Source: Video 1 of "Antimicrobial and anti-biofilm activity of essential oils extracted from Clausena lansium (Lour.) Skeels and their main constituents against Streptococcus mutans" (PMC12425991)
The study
The authors extracted essential oils from leaves, seeds and peels of Clausena lansium and tested what they do to growth, biofilm formation and virulence gene expression of S. mutans UA159. Wells of a 96-well plate were filmed with an automated live cell imager (Lionheart FX).

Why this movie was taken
It is the blank control of the series, a well with BHI broth only, with no bacterial suspension and no oil. Other movies show untreated bacteria and bacteria with each oil. Single greyscale panel of one well; no fluorescent marker is described. Magnification 4×, 37°C, 5% CO2. The methods give one image every 30 min for 48 h, but the file has 72 frames (about 70 distinct), fewer than that implies, so the exact interval or span of this file is unsure. No clock is visible in the frames supplied. The scale bar appears to read 2000 µm.

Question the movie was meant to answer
What does a well without added bacteria look like over the recording, and does anything in it change with time?

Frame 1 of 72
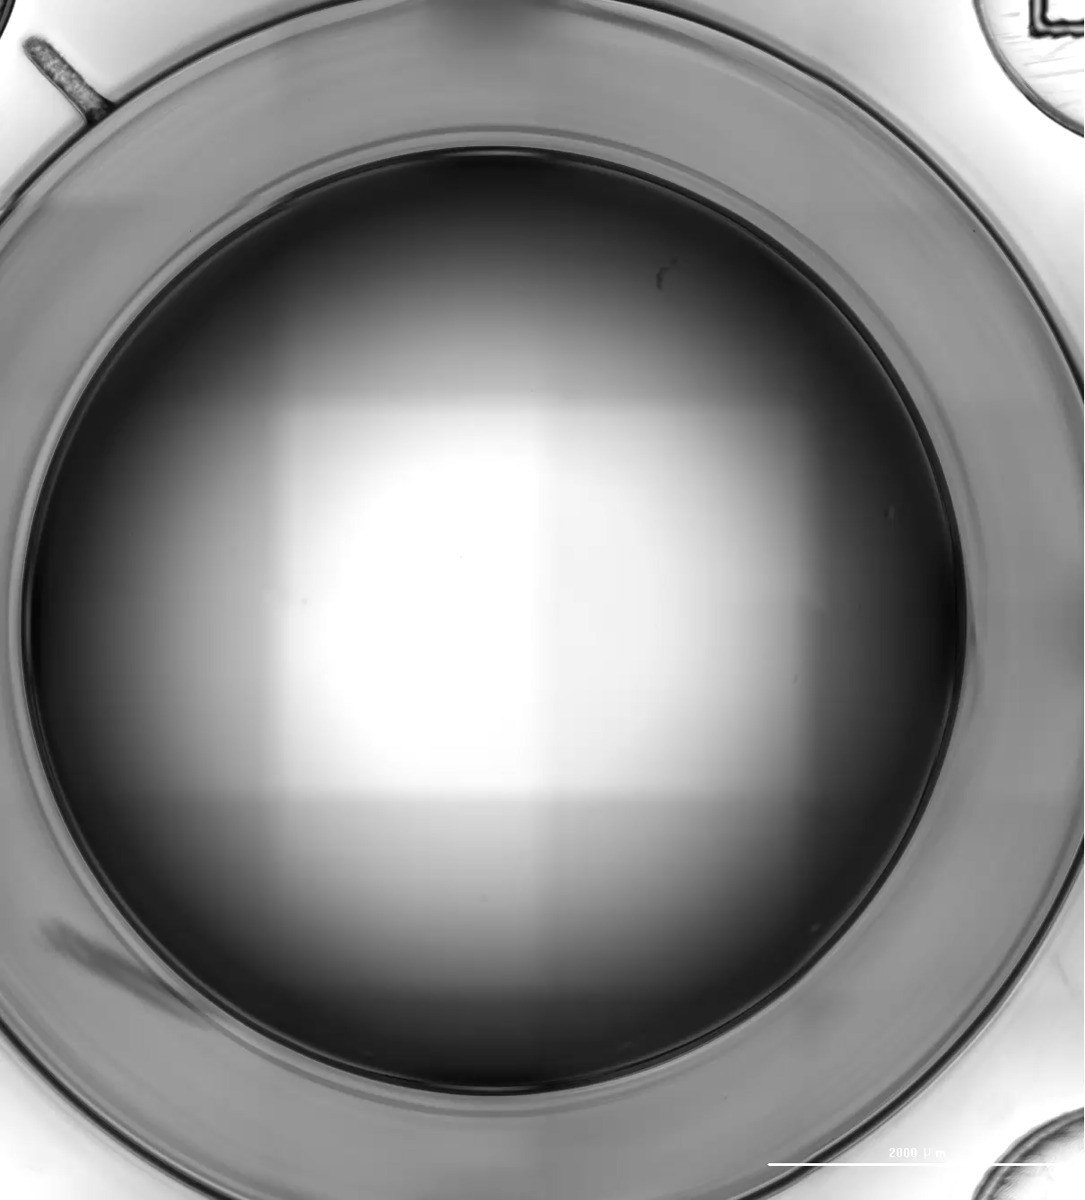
This well holds brain heart infusion broth, a rich medium of peptides, tissue extract and glucose at 37°C and 5% CO2, but no *Streptococcus mutans* was added. In inoculated wells elsewhere, the bacterium ferments the sugar to lactic acid, divides into chains, settles and attaches to the plastic. When sucrose is available, its glucosyltransferases also build sticky glucans that bind cells into biofilm. Here the broth could feed such growth but should have nothing to feed, so the well tests whether contamination, precipitating medium or evaporation could by themselves produce changes that might be mistaken for bacterial growth or an oil effect in the companion movies.

At the start, the broth looks clear and the well floor carries no visible clusters, film or granular lawn. Light passes smoothly through the centre and falls off toward the wall, probably because the curved meniscus bends it; the straight-edged steps are joins between image tiles, not biological boundaries. A small curved fibre-like mark and a few isolated specks are more likely debris or plastic flaws than colonies, and whether they grow will test that. Single cocci, under a micrometre across, would be invisible at 4×, so this frame shows no visible growth but cannot prove sterility.

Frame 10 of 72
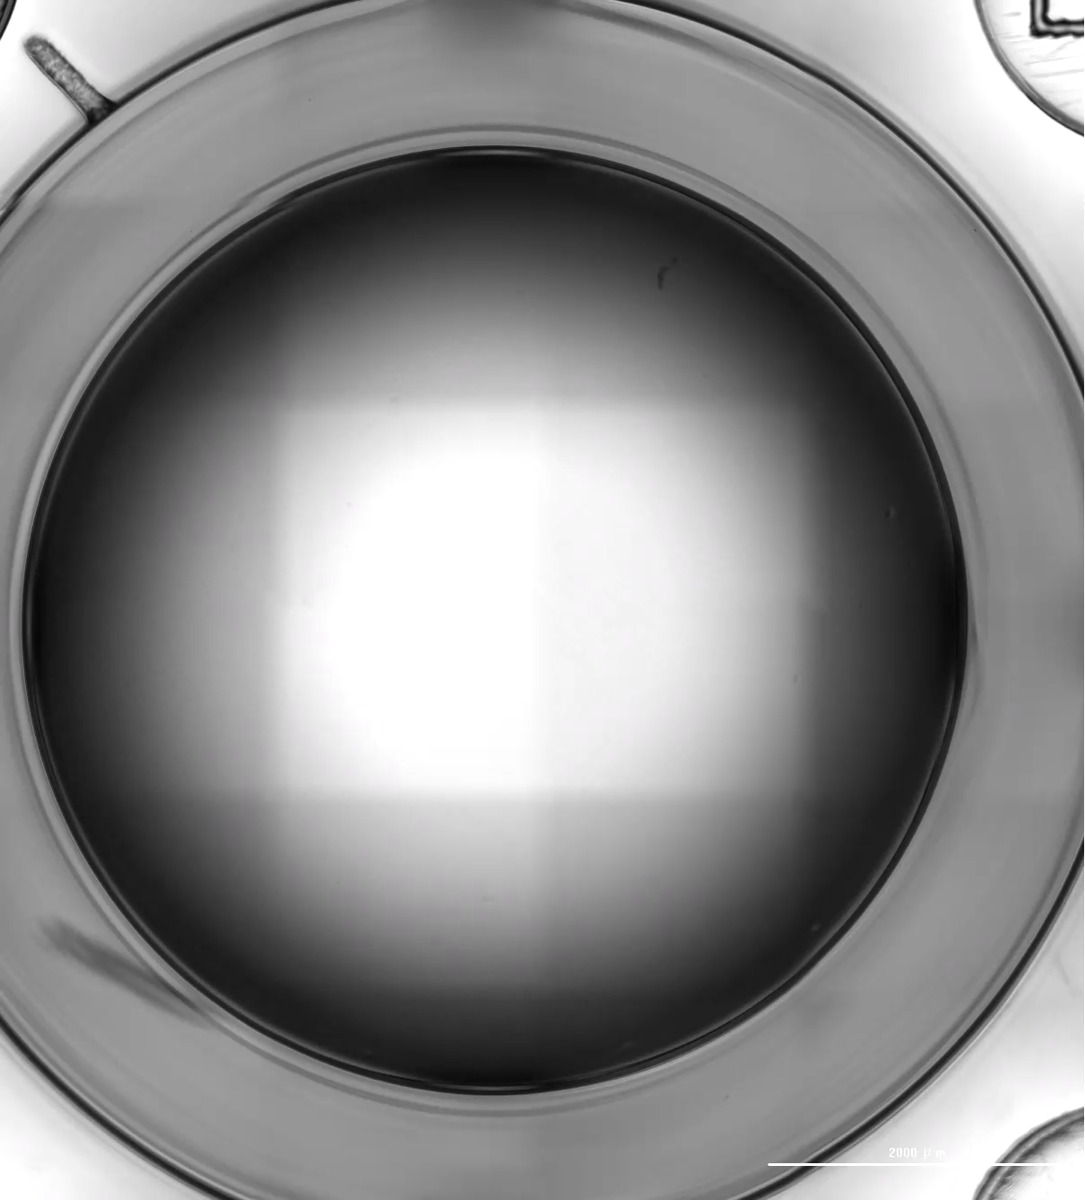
The broth shows no sign of supporting a growing population: no colonies, chains, clusters or film have appeared on the well floor, and the centre transmits light as freely as before. The curved mark has kept its size, shape and place, which supports debris or a plastic flaw over a colony, since a colony fed by this medium should enlarge. A few barely visible specks differ across the well floor, but they stay isolated and do not build up. They are probably drifting or settling medium particles, and are close to the limit of what compression lets us judge.

The zone toward the wall has darkened by about 3%, which is too little and in the wrong place for clouding, since suspended cells should also dim the centre. It is more likely the liquid surface curving slightly more at the wall.

If frames are 30 minutes apart, about 4.5 hours have passed. *S. mutans* in rich broth typically doubles in one to two hours (1.6 hours for UA159 in this medium in one study, PMC6141683), so a rare contaminant could have divided several times and still be invisible at 4×. There is no hint of heavy precipitation.

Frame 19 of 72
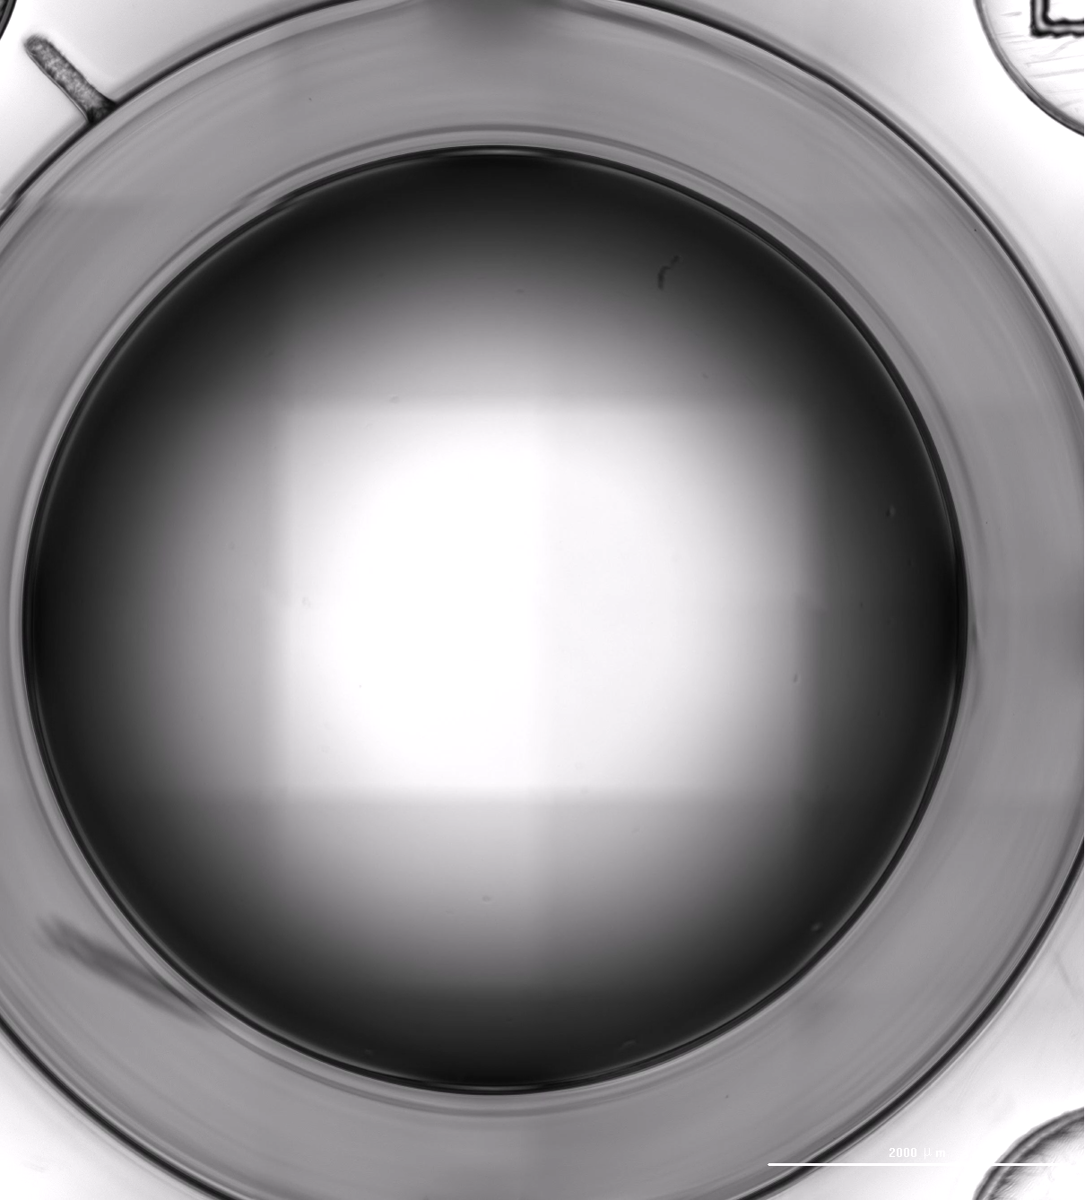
The broth still shows no visible microbial growth: no colony, chain or film appears on the floor, and the liquid has not clouded. Suspended bacteria would scatter light and dim the well from the centre outward. Instead the unsaturated ring just outside the near-white centre has become slightly brighter, while the zone toward the wall has darkened by a further 4% or so. This runs opposite to rising turbidity. It probably means that the meniscus is curving more, as the broth wets the wall or loses a little water; the plastic around the well keeps nearly the same brightness, so a lamp or display change is a weaker explanation.

The curved mark and several specks look crisper but have kept their places without spreading, which fits debris or plastic flaws seen more sharply. Other faint specks come and go, as drifting particles would.

At 30 minutes per frame, about 9 hours have passed. A contaminant doubling every one to two hours could have gone through roughly four to nine generations. A substantial starting contamination is therefore less likely, but descendants of a single cell could still escape detection.

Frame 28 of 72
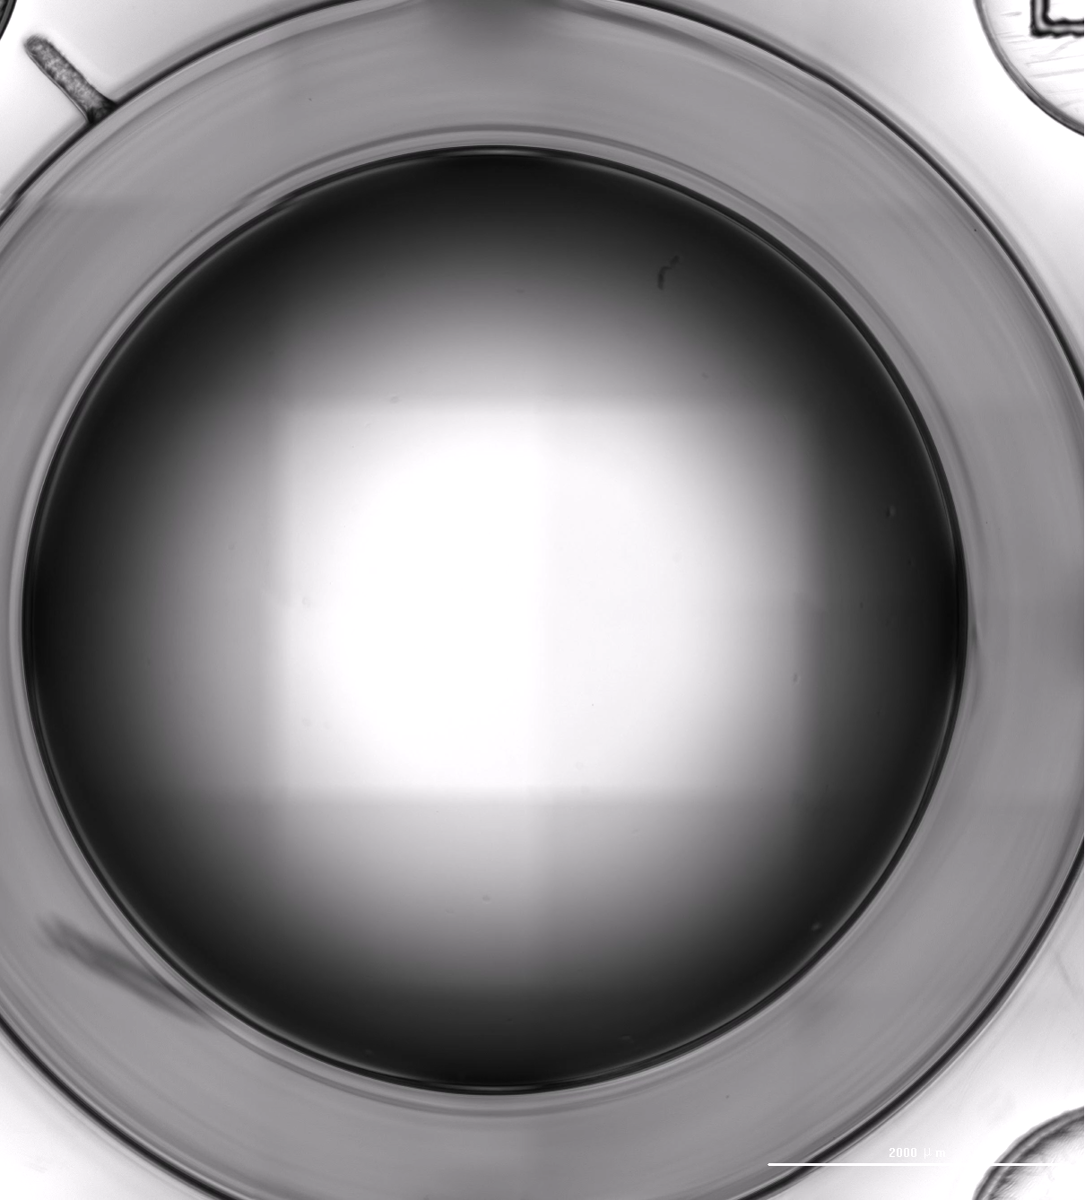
The broth still behaves as a medium without a visible population: no colony, film or granular lawn has formed on the well floor. The curved mark and the persistent specks have kept their size and place, so nothing attached there is enlarging as a fed microcolony would, while the faintest specks come and go without accumulating.

The light gradient has gone on steepening at much the same rate, with the zone toward the wall another 3 to 4% darker and the unsaturated ring around the centre slightly brighter. A steady drift lasting this long is harder to explain by an initial wetting of the wall, and fits slow water loss deepening the meniscus, although nothing here measures volume. It does not fit growth, because suspended cells would dim the brighter ring too.

At 30 minutes per frame, about 13.5 hours have passed, enough for roughly 7 to 13 doublings at one to two hours each. One founding cell could by now have about a hundred to ten thousand descendants, still too few to cloud a well if dispersed. Heavy contamination looks increasingly unlikely, but sterility remains unproven.

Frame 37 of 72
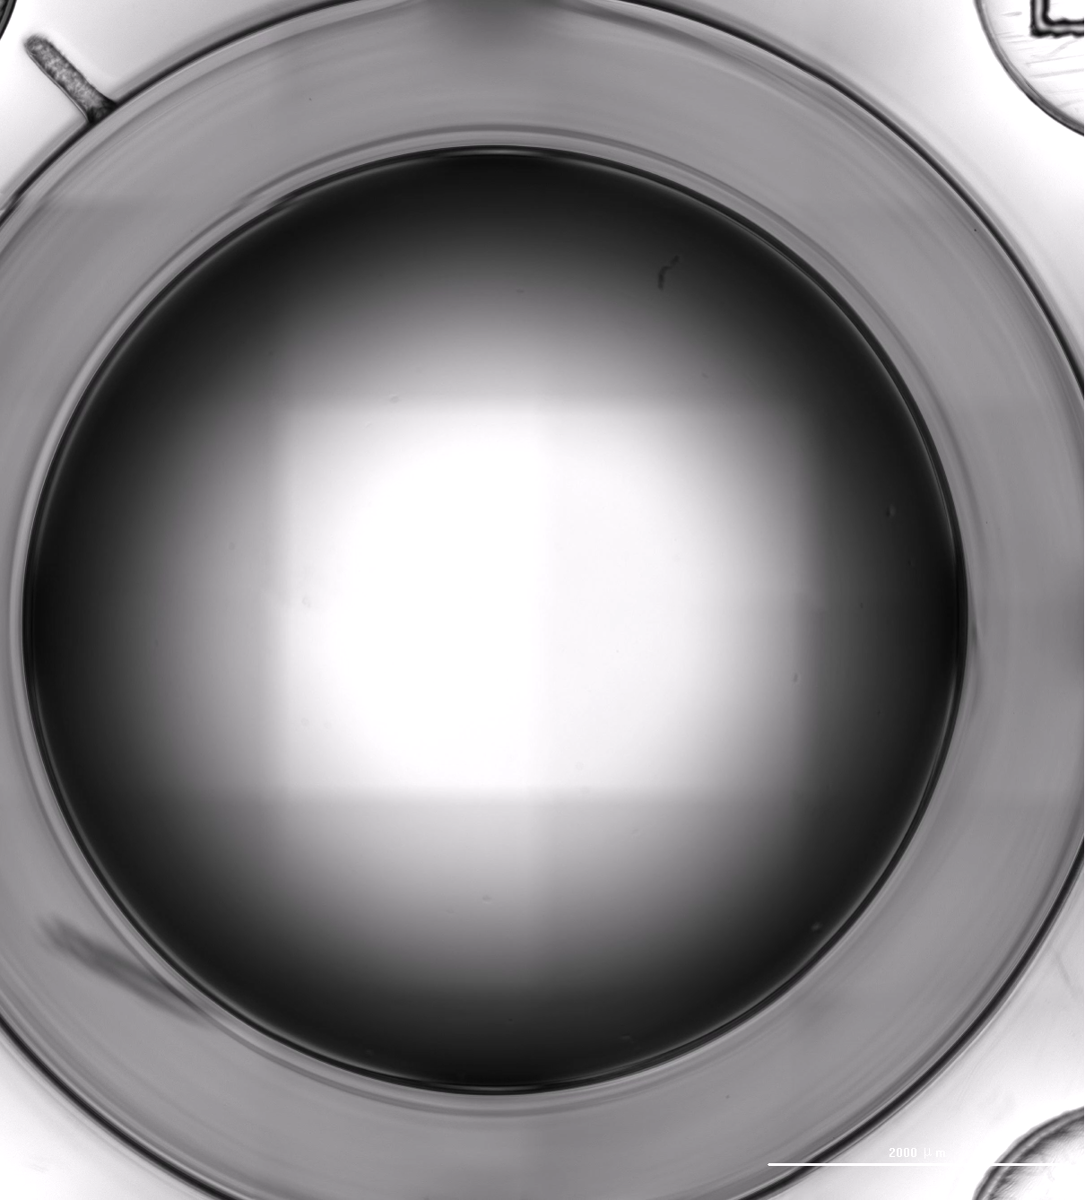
The broth still shows no visible microbial population. No colony or film has appeared on the floor, and the curved mark and lasting specks have not enlarged. One faint speck came to rest between the centre and the wall about a third of the way through the interval, at roughly 15 hours, and has stayed the same size since; it is probably a settled medium particle. Another speck appeared briefly and was gone again, as a drifting particle would be.

The gradient toward the wall has kept steepening slowly, a little over 2% darker in the outer zone and slightly brighter nearer the centre. The probable meniscus change is therefore continuing rather than finished, and still points away from clouding.

At 30 minutes per frame, about 18 hours have passed, or 9 to 18 doublings at one to two hours each. One founder could have left roughly 500 to 260,000 cells. Dispersed, they would still be too few to cloud the broth. If they stayed together on the plastic, the upper end would make a clump tens of micrometres wide, which should be detectable here. Fast, attached growth is therefore becoming less likely, but slow or dispersed contaminants are not excluded.

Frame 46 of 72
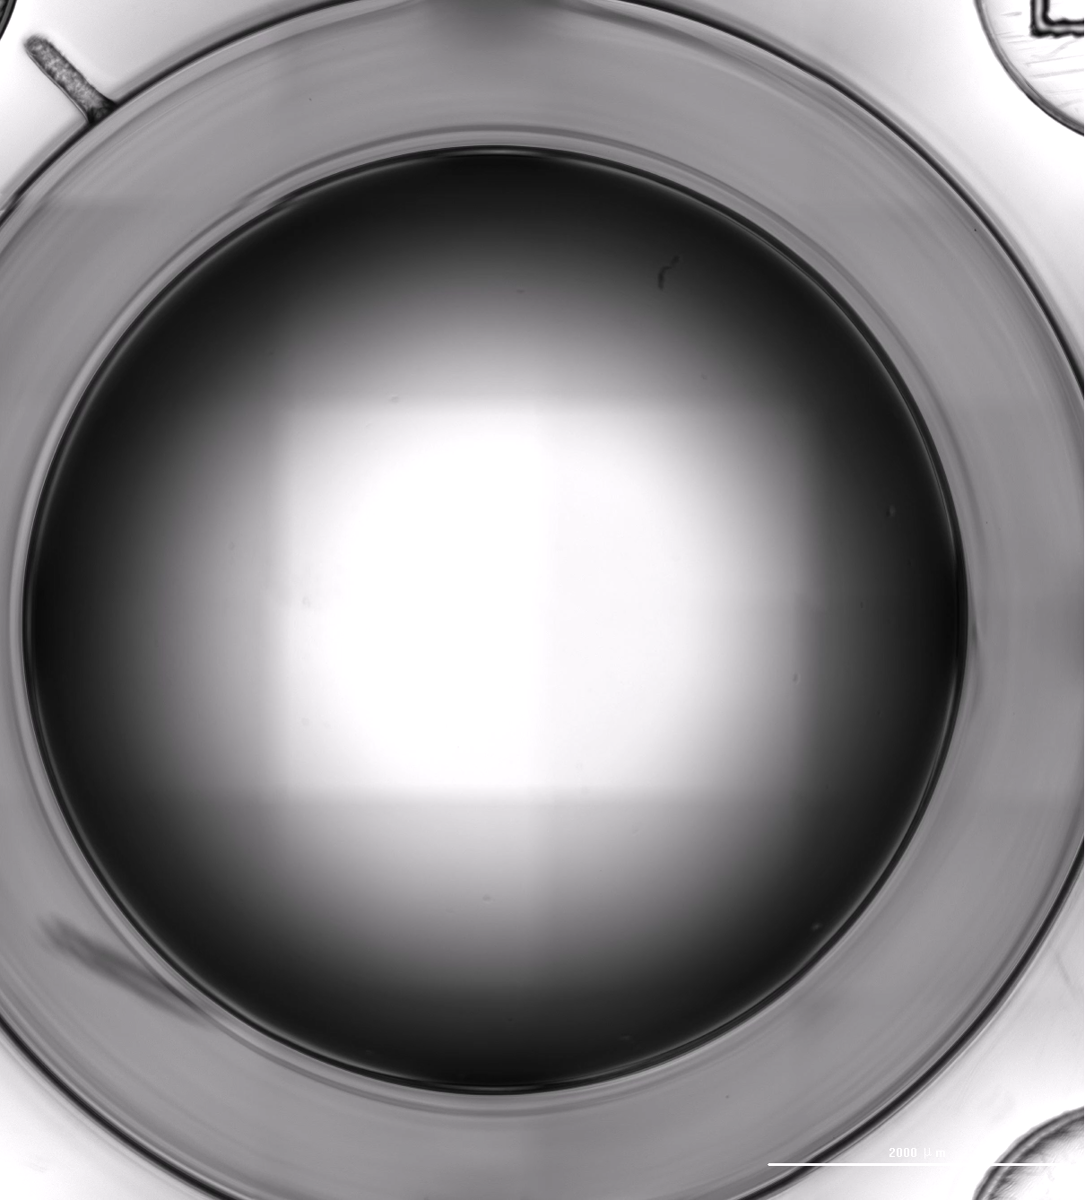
The broth still supports no visible microbial population. The floor carries no colony or film, and the curved mark and older specks have not enlarged. The faint speck that settled between the centre and the wall at about 15 hours has held its place without obvious growth, and no further speck has clearly joined it. It is probably a medium particle, since a microcolony should keep enlarging.

The zone toward the wall has darkened by nearly another 3% while the unsaturated ring around the centre brightened slightly. This is the same slow steepening as before, consistent with a deepening meniscus and gradual water loss, and not with haze or heavy precipitation.

At 30 minutes per frame, about 22.5 hours have passed. Without a lag, one founder doubling every one to two hours could have left roughly 2,000 to 6 million cells. At the upper end, an attached clump would exceed 100 µm and should be obvious, while dispersed cells might only begin to haze the broth, which the near-saturated centre could hide. Fast attached growth is now unlikely; slow or dispersed contaminants remain possible.

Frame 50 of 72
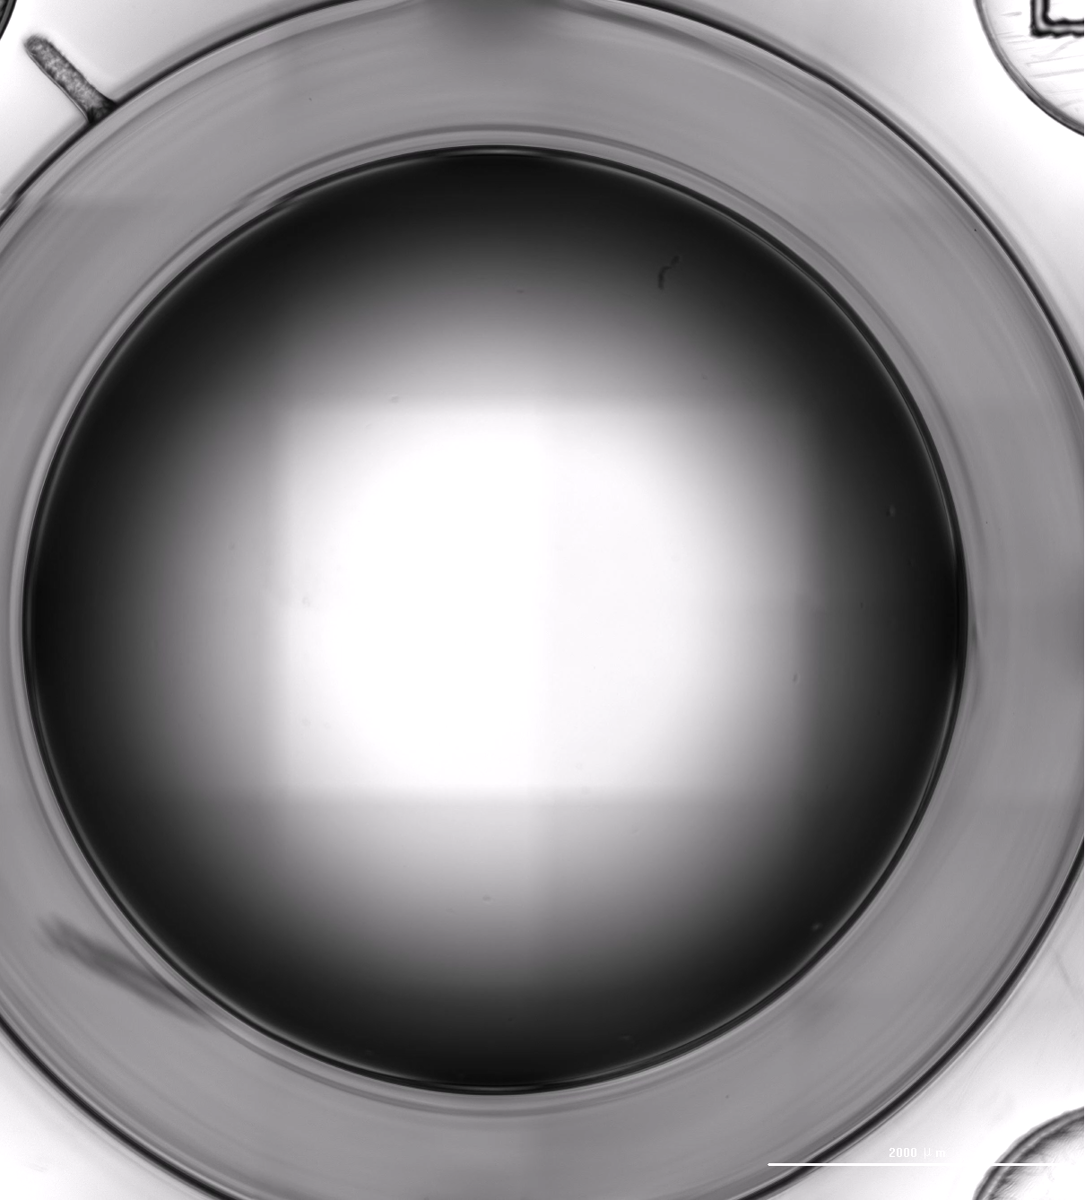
The broth still has no visible microbial population. The floor carries no colony, chain or film. The faint specks between the centre and the wall, including the one that settled at about 15 hours, have held their places without enlarging. More than nine hours without growth favours a medium particle over a microcolony, although a very slow grower could still look the same.

At 30 minutes per frame, about 24.5 hours have passed. Without a lag, one founder doubling every hour could now have left over 20 million cells. If a typical 100–200 µl fills the well, that is roughly 10⁸ per millilitre, where broth usually begins to look cloudy. The saturated centre could hide slight haze, but the unsaturated ring just outside it has become slightly brighter rather than dimmer. Only the outermost zone has darkened, by about 1%, continuing the slow optical steepening. This weakens the case for fast dispersed growth, while slow or late-starting contaminants remain possible.

